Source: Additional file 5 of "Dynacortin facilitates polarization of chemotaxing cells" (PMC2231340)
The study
The authors ask whether dynacortin, which is found in the cell cortex and in surface protrusions, has a role in chemotaxis of Dictyostelium discoideum. They compare control cells with cells depleted of dynacortin by a hairpin plasmid, in two strain backgrounds, Ax2 and Ax3(Rep orf+).

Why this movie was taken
It is the control for the Ax3(Rep orf+) background. Cells have wild-type dynacortin and carry only the empty vector. They were starved and pulsed with cAMP for several hours, then filmed in a single field around a micropipette (the needle, entering from the left with its tip near the middle) releasing 1 µM cAMP. Differential interference contrast, 40× objective, greyscale; there is no fluorescent marker. Frames are stated to be 5 s apart. The methods give 20 min recordings, but this file has 340 frames (about 28 min at 5 s), so total duration is unsure. No clock or scale bar is printed.

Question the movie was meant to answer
What do the shape, protrusions and movement of control cells look like over time around a cAMP source?

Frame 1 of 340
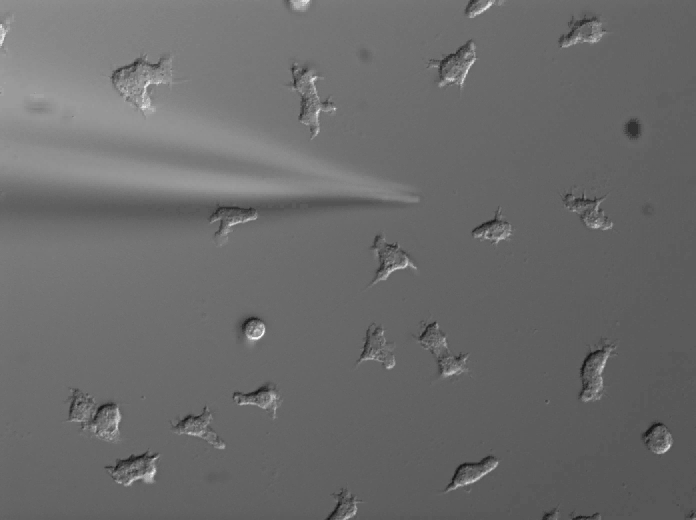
These are starved Dictyostelium amoebae, which, after hours of cAMP pulses, are expected to carry the receptors and signalling machinery that let them aggregate toward cAMP. In other work, cAMP binding to the receptor cAR1 activates G proteins, and Ras signalling then biases Arp2/3-driven actin assembly toward the up-gradient side, with PI3K contributing but not essential for sensing the gradient (PMC3969243), while myosin II contracts the rear and restrains the flanks. Dynacortin cross-links actin in the cortex and protrusions, so it could affect how the cell shapes and steers its front. These cells have normal dynacortin, and their response to the needle's cAMP sets the baseline for the depleted cells.

At the start, the cells are active but share no common heading. They lie scattered around the needle tip, and most extend two or three blunt lobes plus fine, filopodia-like spikes in several directions, including the cell beside the needle shaft, which is branched into separate arms. A few are elongated, with a broad end and a tapered one, so some have probably polarised already, but their axes do not consistently point at the tip. Two cells are rounded and probably poorly attached, perhaps unhealthy or dividing. A few cells touch, without forming streams. A single frame cannot show whether the gradient is established or which lobes are advancing.

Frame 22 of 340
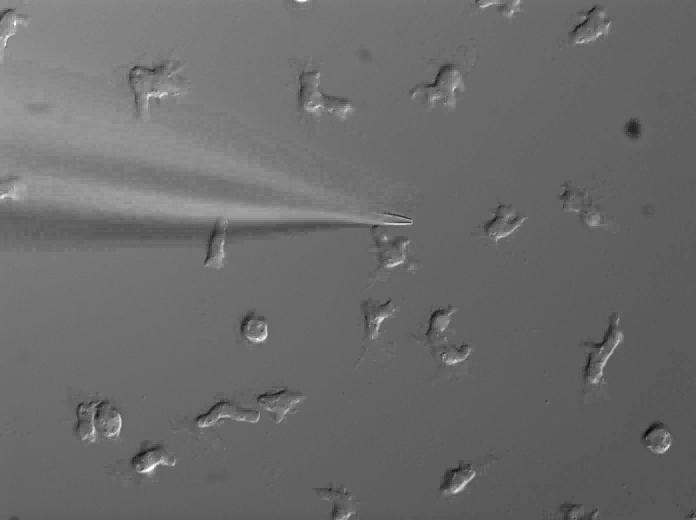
The cells are remodelling their fronts over about 105 s, and some begin to favour the needle's side, but the field has not yet aligned. The needle tip was shifted and came into focus during this interval, so the cAMP gradient was probably still changing. Below the tip, the nearest cell keeps an arm reaching up to the needle, and the cells behind it advance the same way, one leaving fine strands attached to the substrate. The two cells at lower left lengthen or move toward the tip's side, while one above it drops new lobes toward it.

Others disagree: the cell beside the shaft loses its branches and becomes a single rod across the needle, the lower elongated cell retracts its broad end and backs away, and the nearest cell on the right drifts slightly outward. This fits competing actin-driven lobes, with local Ras/PI3K signalling probably stabilising some while myosin II withdraws others. Spontaneous motility could explain part of it. The two rounded cells stay put.

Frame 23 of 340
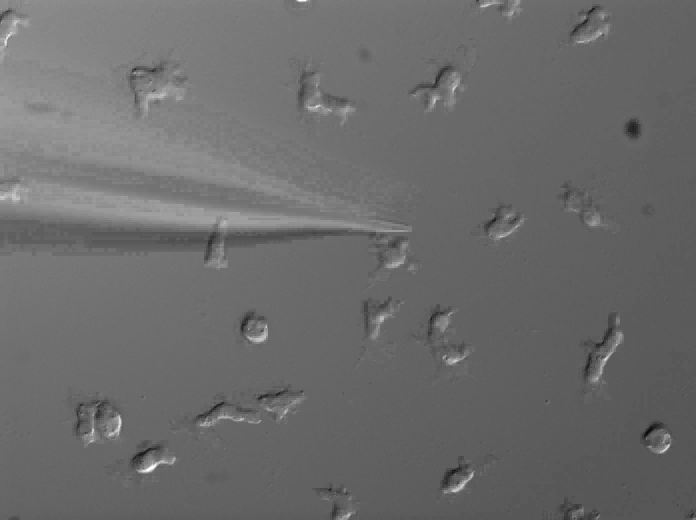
The cells barely change in these 5 s, but their cAMP source has moved: the needle tip drops slightly, out of sharp focus and closer to the cell just beneath it. The gradient is therefore still being reset, and steering seen so far should not be read as a response to one fixed source.

cAMP diffuses across a cell's length in roughly a second or less, so nearby cells probably already sense the shift. In other work, Ras, PI3K and the first actin burst respond within several seconds, but a single pseudopod grows for about 13 s on average (PMC2668753), and a cell needs several of them to turn. Fittingly, cell bodies and axes hold, and the rod-shaped cell still lies across the shaft. Only lobe tips differ: the arm of the cell above the needle bends slightly downward, and a cell below extends a thin point outward. Such changes are small enough to be ordinary protrusion flicker.

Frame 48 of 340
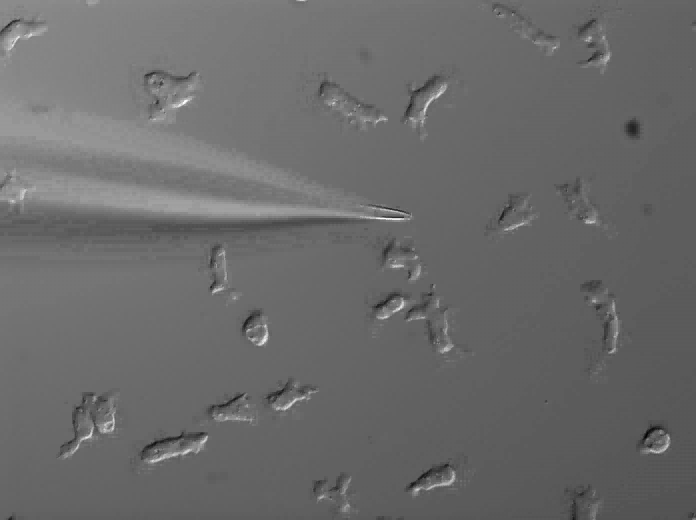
Over these 125 s, more cells build one dominant axis, and several of those axes now point toward the cAMP source. The angular cell above the needle straightens into a rod with its lower end toward the tip. Its branched neighbour also becomes elongated and extends a lower lobe tipward, while the curved cell below becomes a column reaching up. The long cell at right swings its upper front toward the needle as its rear is drawn up, and one at lower left lengthens in the tip's direction.

This fits a winning Ras/PI3K-driven actin front, with cortical tension and myosin II probably suppressing side lobes and retracting the rear; cross-linkers such as dynacortin may help set that cortex's stiffness.

Steering remains incomplete. The rod-shaped cell slides off the shaft, perpendicular to the tip's direction, one of the paired cells extends outward, and the cell under the tip sends a lobe away. The needle was raised again, so a shifting gradient or spontaneous polarity could contribute.

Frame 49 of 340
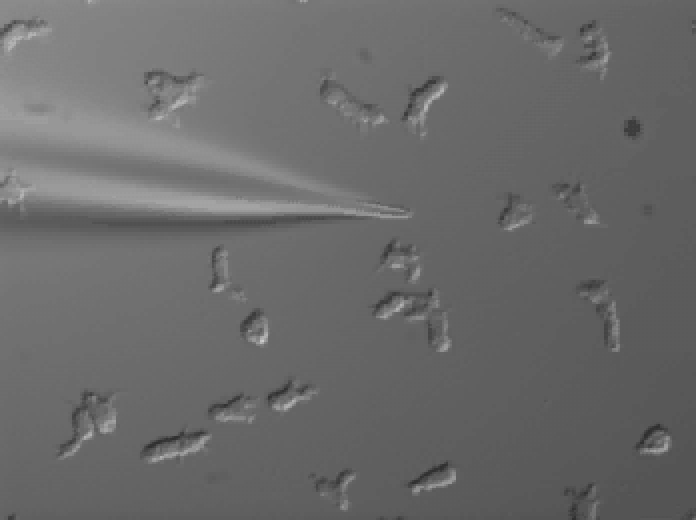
The cells keep the axes they had 5 s ago, and no cell visibly turns or travels. That is expected: in other work, crawling Dictyostelium cover roughly 10 µm per minute, under 1 µm in this time, so polarity already built into the cortex should outlast one frame. The rod-shaped cell below the shaft, the two elongated cells above the tip and the lower-left group all hold their headings.

Change is confined to the edges, where actin-driven protrusions turn over fastest. The front of the long cell at right broadens slightly toward the needle, and below the tip a lobe of the branched cell now appears to meet its smaller neighbour. This contact is probably incidental, with no sign of streaming. The image is coarser here, so lost fine spikes or the rounded cells' more angular outlines cannot be read as retraction or spreading. The tip also shifts slightly again, so the gradient may not yet be steady.

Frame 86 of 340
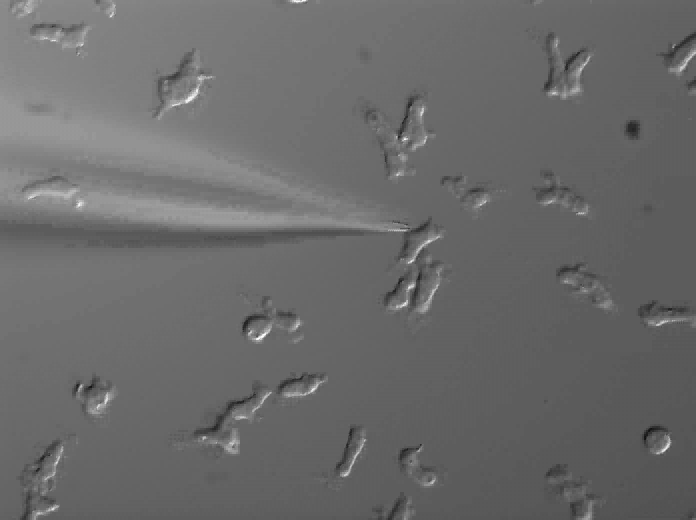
Polarity is now turning into net movement, and over 185 s the field begins to converge on the cAMP source. The nearest cell extends until its front meets the tip, although the needle also dropped toward it. The cells behind it gather into parallel columns pointing the same way. The elongated pair above bring their lower, tipward ends together as they advance, while the nearest cell on the right crawls inward and the long one behind it turns its axis toward the tip. A branched cell near the bottom resolves into one rod facing the source, so lateral pseudopods are probably being suppressed as a single Ras-driven actin front wins.

At upper right, a long cell runs up against its neighbour and the two settle side by side, fronts toward the needle. The lower-left trio closes up head to tail. In other work, rear-released cAMP relays such streams (PMC5445419), but shared direction or chance contact could also explain this one.

The response is uneven. The rod that left the shaft pours its body into a thin, flat lobe, abandons its old position within about 50 s and slips past the nearby rounded cell, nearing the source only indirectly. One of the far-left pair separates and moves away, and the spiky cell above the shaft keeps reshaping without advancing. The two rounded cells become smoother and more spherical, probably through cortical contraction and weak adhesion; mitosis remains possible.

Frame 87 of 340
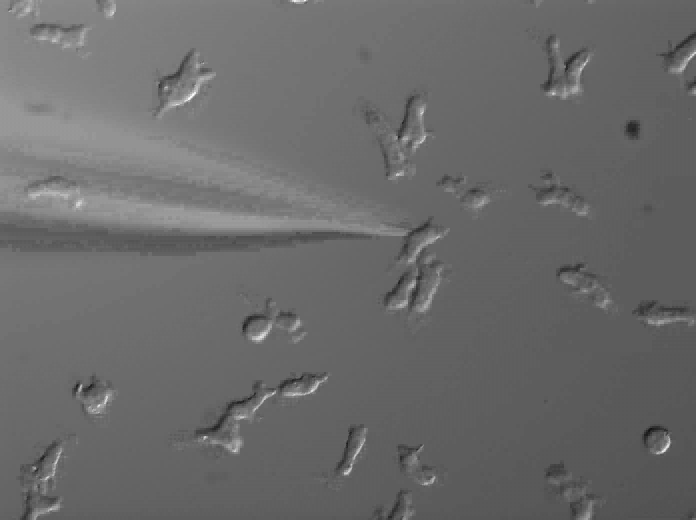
The converging cells keep their headings over these 5 s, and no cell body turns or clearly travels, so the polarity built up earlier is holding while only the edges remodel. The cell at the needle tip pushes a thin point slightly farther past the source. That close, the gradient across its length may be shallow or its receptors near saturation, so its front could be poorly steered, but the tip also dips again and ordinary protrusion flicker would look similar.

At lower left, the narrow gap between the lead cell and the one behind it now appears bridged by a thin front extension. Front-to-rear contact would suit an early stream, though one touch cannot show that the follower is sensing cAMP from its neighbour. The spike on the cell above the shaft looks shorter and broader, possibly as actin fills its base. The image is coarser here, so such fine-edge changes are tentative.

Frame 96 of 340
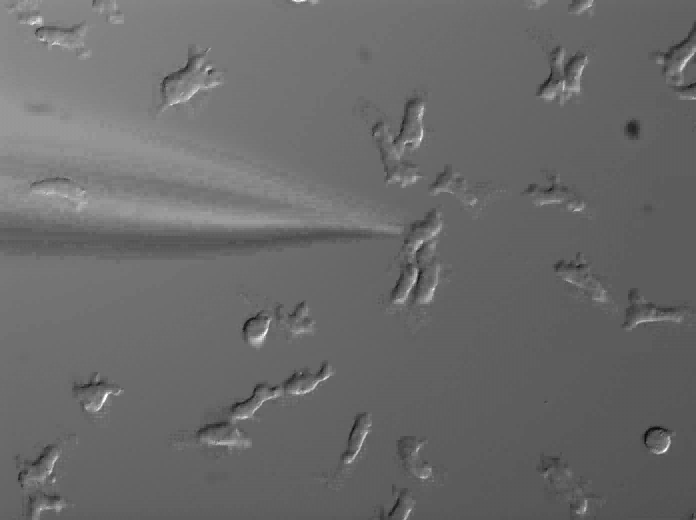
Cells around the source keep converging over these 45 s, now mostly by drawing up their rears behind established fronts, as expected if myosin II contracts the back while actin assembly holds the front. Above the tip, the left cell of the pair pulls in its long tail, leaving faint material behind, while its tipward end broadens. The nearest cell on the right shifts its bulk into its source-facing end, and the lone rod below slides lengthwise toward the tip.

The cell at the needle swings its front from pointing past the source to a more upright position, rather than crawling on. It is probably re-steering beside the source, with its two followers packed behind it.

At lower left, the leader extends a narrow front and the middle cell stays close behind, but the third flattens and loses its overlap with them, weakening the stream reading. The far-right cell splits its leading end into two lobes, so competing pseudopods persist. One rounded cell now tapers at one side, making a stable mitotic sphere less likely.

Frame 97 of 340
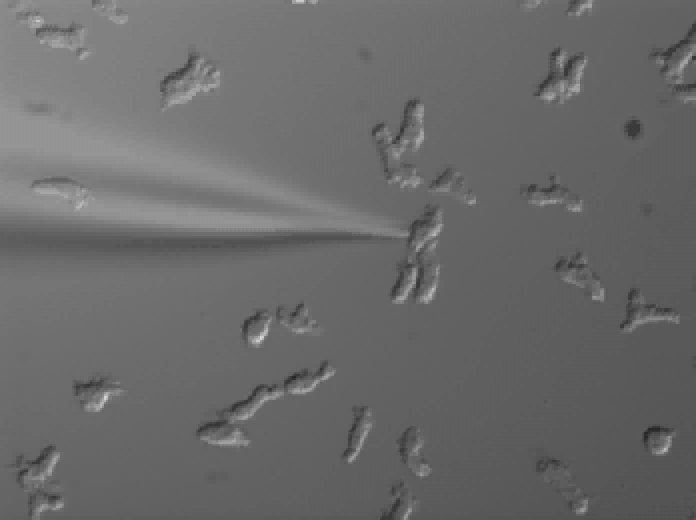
The cells hold their headings over these 5 s, with front growth continuing in small increments and no body turning, as expected if established polarity outlasts individual protrusions. The front of the cell at the needle becomes slightly more upright, consistent with the re-steering noted earlier, although the tip also shifts toward it. Below, the lone rod's source-facing end reaches a little farther, and its hooked neighbour pushes its upper end up and straightens, probably as new actin assembly fills one front.

The cell over the shaft extends its leading end slightly toward the tip, while the flattened cell beside the rounded one spreads a thin point sideways, not directly up-gradient. At lower left, the middle cell's rear again lies close to the third cell, so the separation seen before is not clearly lasting. The blunter spikes on the cell above the shaft cannot be read as retraction in this coarser image.

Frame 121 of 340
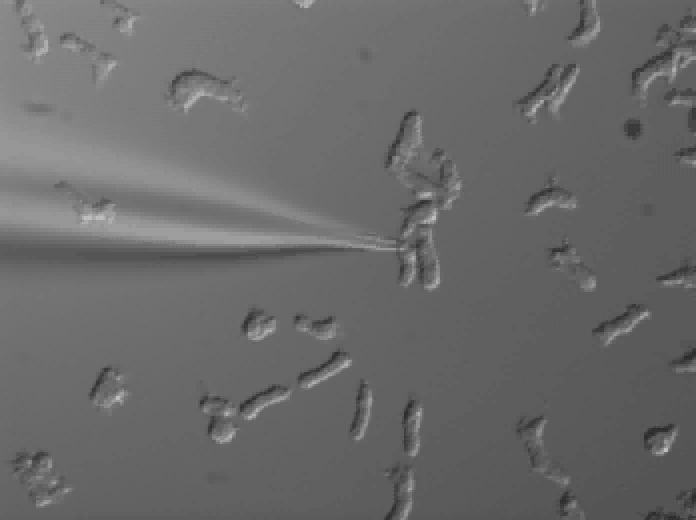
The cells are building a cluster at the cAMP source while outlying ones still lock onto the gradient over these 120 s. The cell at the tip rounds and shortens instead of travelling on, and its two followers close in beneath it. Of the pair above, one cell draws its body in while its partner flattens into a thin sheet that spreads toward the source, and the right-hand neighbour swings upright beside it. Cells may lose direction here because cAMP is high and the gradient is hard to read, though crowding and another needle shift could contribute.

Farther out, the spiky cell above the shaft finally builds an extension toward the tip. The cell over the shaft first sends a lobe downward, then replaces it with one facing the source. The three-armed cell at right resolves into a rod, and the two rods below advance, consistent with actin at one front and myosin II retracting side lobes.

At lower left, the leader outpaces the middle cell and the third rounds up, then becomes two-lobed. The head-to-tail contact is therefore not yet a stable stream, but relay and a shared needle gradient both remain possible.

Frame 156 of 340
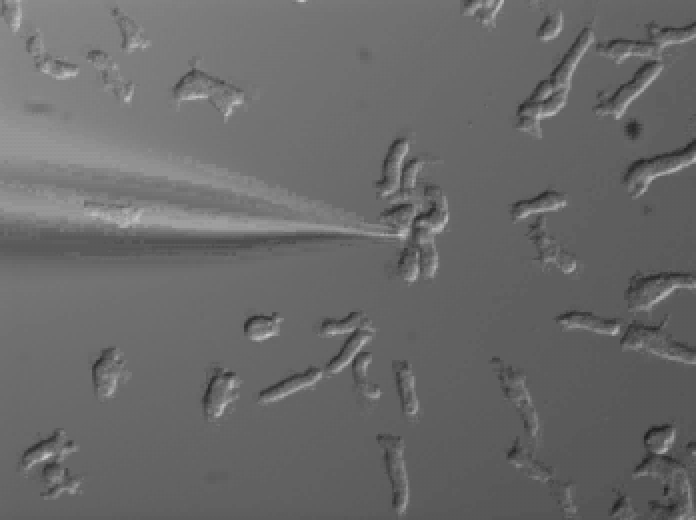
The cells are now recruiting from farther out and lining up head to tail, while those at the source pack into a compact cluster. Over these 175 s, elongated cells enter from the right with fronts toward the tip, several close behind one another, and at upper right a newcomer reaches the rear of the paired cells to make a continuous file. In other work, cAMP released at the rear guides followers (PMC5445419), so relay is plausible here, though a shared needle gradient would also align them.

At lower left, the middle cell catches the leader and stays in contact. The cell that had lain flattened beside the rounded one stretches into a tipward rod, and it, the file and another rod from below all reach toward one point short of the tip.

At the source, the flattened cell contracts into a short rod and the right-hand cell curls around the cluster, probably because its front keeps re-steering where cAMP is high or crowding deflects it. Responsiveness remains uneven: the spiky cell above the shaft reshapes with little advance, while the rounded cell only pushes out a small tipward protrusion.

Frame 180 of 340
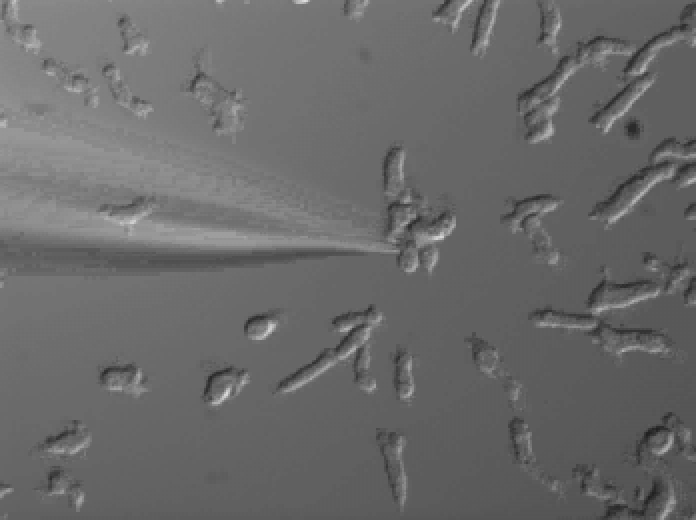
The cells outside the cluster keep feeding inward over these 120 s, and several now travel as files, so recruitment is becoming more collective. At upper right, another elongated cell joins the file's rear while its leading end bunches up and barely advances. Below, the right-hand rods crawl inward one behind another, and the thin, flattened cells toward the bottom stretch into a chain. Rear-released cAMP could be guiding these followers, but the shared needle gradient cannot be excluded.

At the source, cells tighten rather than disperse: the short rod is drawn into the cluster, while the curled cell opens and points outward. A lowered needle, crowding or high local cAMP could each disturb its steering.

At upper left, cells also move tipward, and the broad, spiky one builds a larger lower lobe as its trailing part thins, probably through myosin II contraction. Biasing a front does not guarantee progress: the rounded cell largely retracts its protrusion, and the left-hand cell turns its axis with little approach.

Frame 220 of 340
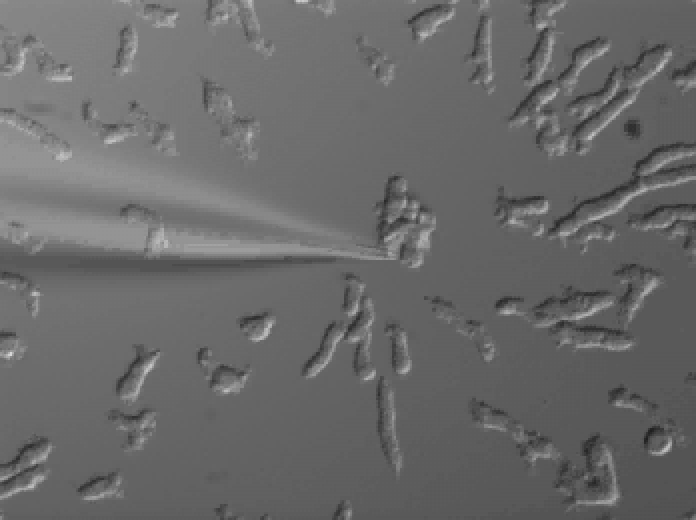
The cells are now being recruited from nearly every side, and the group at the source pulls itself into a compact mound over these 200 s. The upper rod shortens into it and the outward-pointing curled cell is drawn in, so that outward heading did not last. Cell-cell adhesion, which rises during starvation in other work, probably helps hold them there, along with high local cAMP. Below, the column straightens and climbs toward the tip, with a long, tapered cell closing in behind.

On the right, one long file extends inward while the upper-right one thickens into parallel rods with a nearly stalled leading end. At lower right the rear of the flattened chain does something different: its cells curl around one another into a closed loop within about 100 s. Cells circling this way are not all steering by the needle, so local cues, either cAMP relay or the contact following known from other work (PMC7213982), probably take over there. Two lower-left cells touch, then move tipward one behind the other.

At upper left, cells stretch broad fronts tipward and draw out thin tails, but one later swings sideways. The cell over the shaft bends its front across the needle instead of toward the tip. The rounded cell becomes angular, and its neighbour flattens and sends a lobe away.

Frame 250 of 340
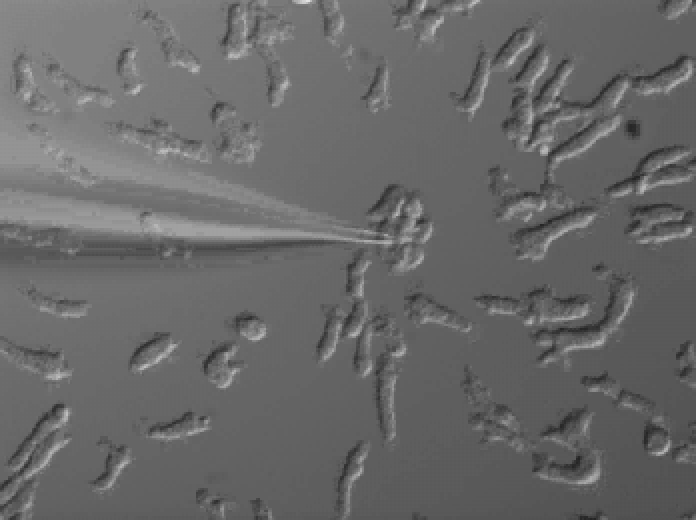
The left side of the field, which lagged until now, is turning toward the source over these 150 s, so recruitment becomes nearly radial. The cell just below the shaft swaps a downward-pointing end for a lobe facing the tip, then straightens into a rod behind it. Another below it stretches the same way, and the branched cell at lower left resolves into a single rod. This fits a new Ras-driven actin front outcompeting the old one while myosin II draws in the rest.

The mound rounds up without shedding cells, and the column's lead cell now reaches its base as the tapered cell joins the rear. Files are less stable: the long right-hand one breaks as its leader shortens and pulls away, while two cells below join into a hooked chain. Head-to-tail contact is therefore transient here. At lower right the loop tightens, then partly opens into a hook, but its cells stay curled together instead of travelling inward.

The upper-right group still bunches at its stalled front. The spiky cell draws in its tail and spreads new lobes without clear progress, and the formerly rounded cell and its neighbour remain unrecruited.

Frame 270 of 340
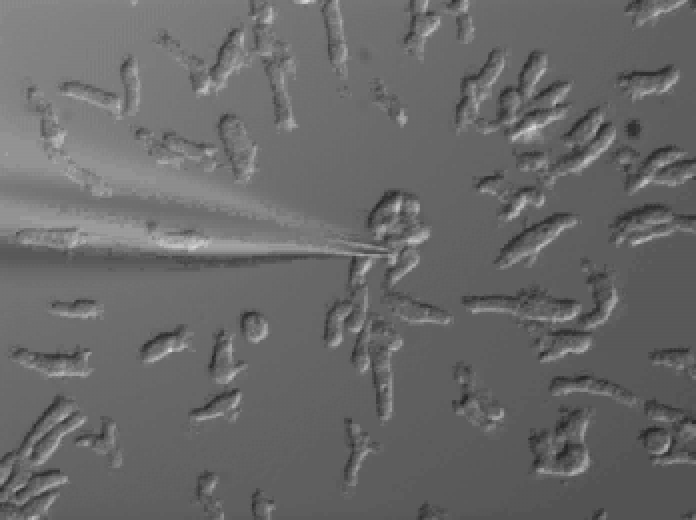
Several laggards left of the source take up one axis over these 100 s. The spiky cell above the shaft goes first, pulling in its scattered lobes within about 50 s and smoothing into a rod with its lower end angled tipward. It has polarised but barely advanced, so cortical contraction probably cleared its competing fronts before traction built up. The cell over the shaft swings its front from across the needle to along it, and a lower-left rod stretches inward, then draws up its rear.

Away from the needle, cells organise around other points. At upper right, the bunched cells fan out around a shared point as the rear cell detaches. At lower right, the hook closes into a ring again, and newcomers gather around the second rounded cell. Local cAMP release may compete with the needle in these places, though crowding and adhesion could do the same.

The mound stays compact, but a cell at its base stretches downward as the needle drops. Polarity is still reversible: the bottom rod's front forks, and the hooked chain on the right comes apart. The rounded cell near the shaft remains unrecruited.

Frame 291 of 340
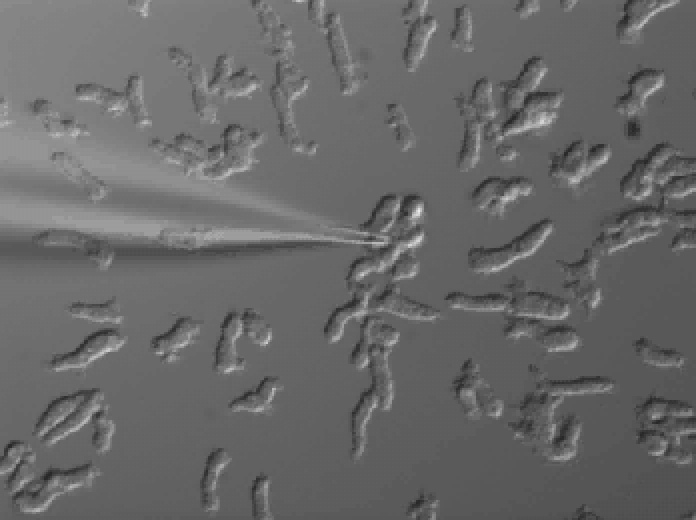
Front selection is visible almost step by step left of the source, while an apparent gain in polarity nearby is lost over these 105 s. The lower-left rod splits its leading end into two lobes within about 35 s. It then withdraws the lower lobe and lengthens along the tipward one, fitting competition in which cAMP-biased Ras signalling probably favours one actin front and myosin II retracts the other.

The spiky cell above the shaft instead curls against its neighbour and spreads into lobes again, so a smooth, tipward shape does not by itself mean lasting polarity. The cell farther back over the shaft bends its front downward, off the direct path. The unrecruited rounded cell becomes irregular and touches its neighbour, which loses its lower lobe.

Below the source, the bottom rod resolves its forked front and joins the column's rear, while the mound loosens into elongated cells linked to the column. Needle movement may contribute to that rearrangement. The lower-right ring also starts to open, as its cells uncurl toward a neighbouring rod and the source side. Cells from above and the right keep advancing, so recruitment continues despite reversible polarity.

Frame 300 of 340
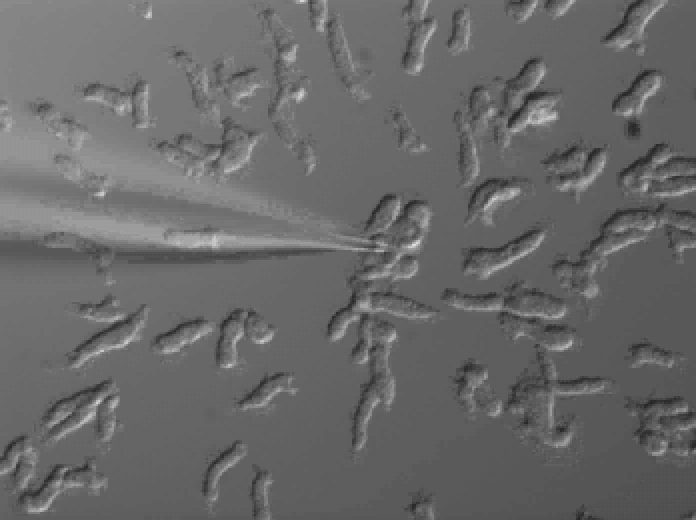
The lagging cells left of the source now move on the axes they recently chose, and they do it by clearing side lobes as well as extending fronts. The lower-left rod draws its front into a narrow point and pulls its rear along over these 45 s, probably through actin assembly ahead and myosin II contraction behind, though the point rises toward the shaft more steeply than the direct path to the tip. The neighbour ahead of it loses its underside lobe and smooths into a tipward rod within about 30 s. The cell below them also smooths, then roughens and splits its front again, so suppression of competing lobes is brief.

The cell over the shaft slides along it toward the tip, while the one behind extends farther downward, off course. From above, a long cell advances inward, and at right a two-lobed cell stretches a lower front tipward. The spiky cell stays lobed. The mound and column hold together with little net change, despite a slight needle shift.

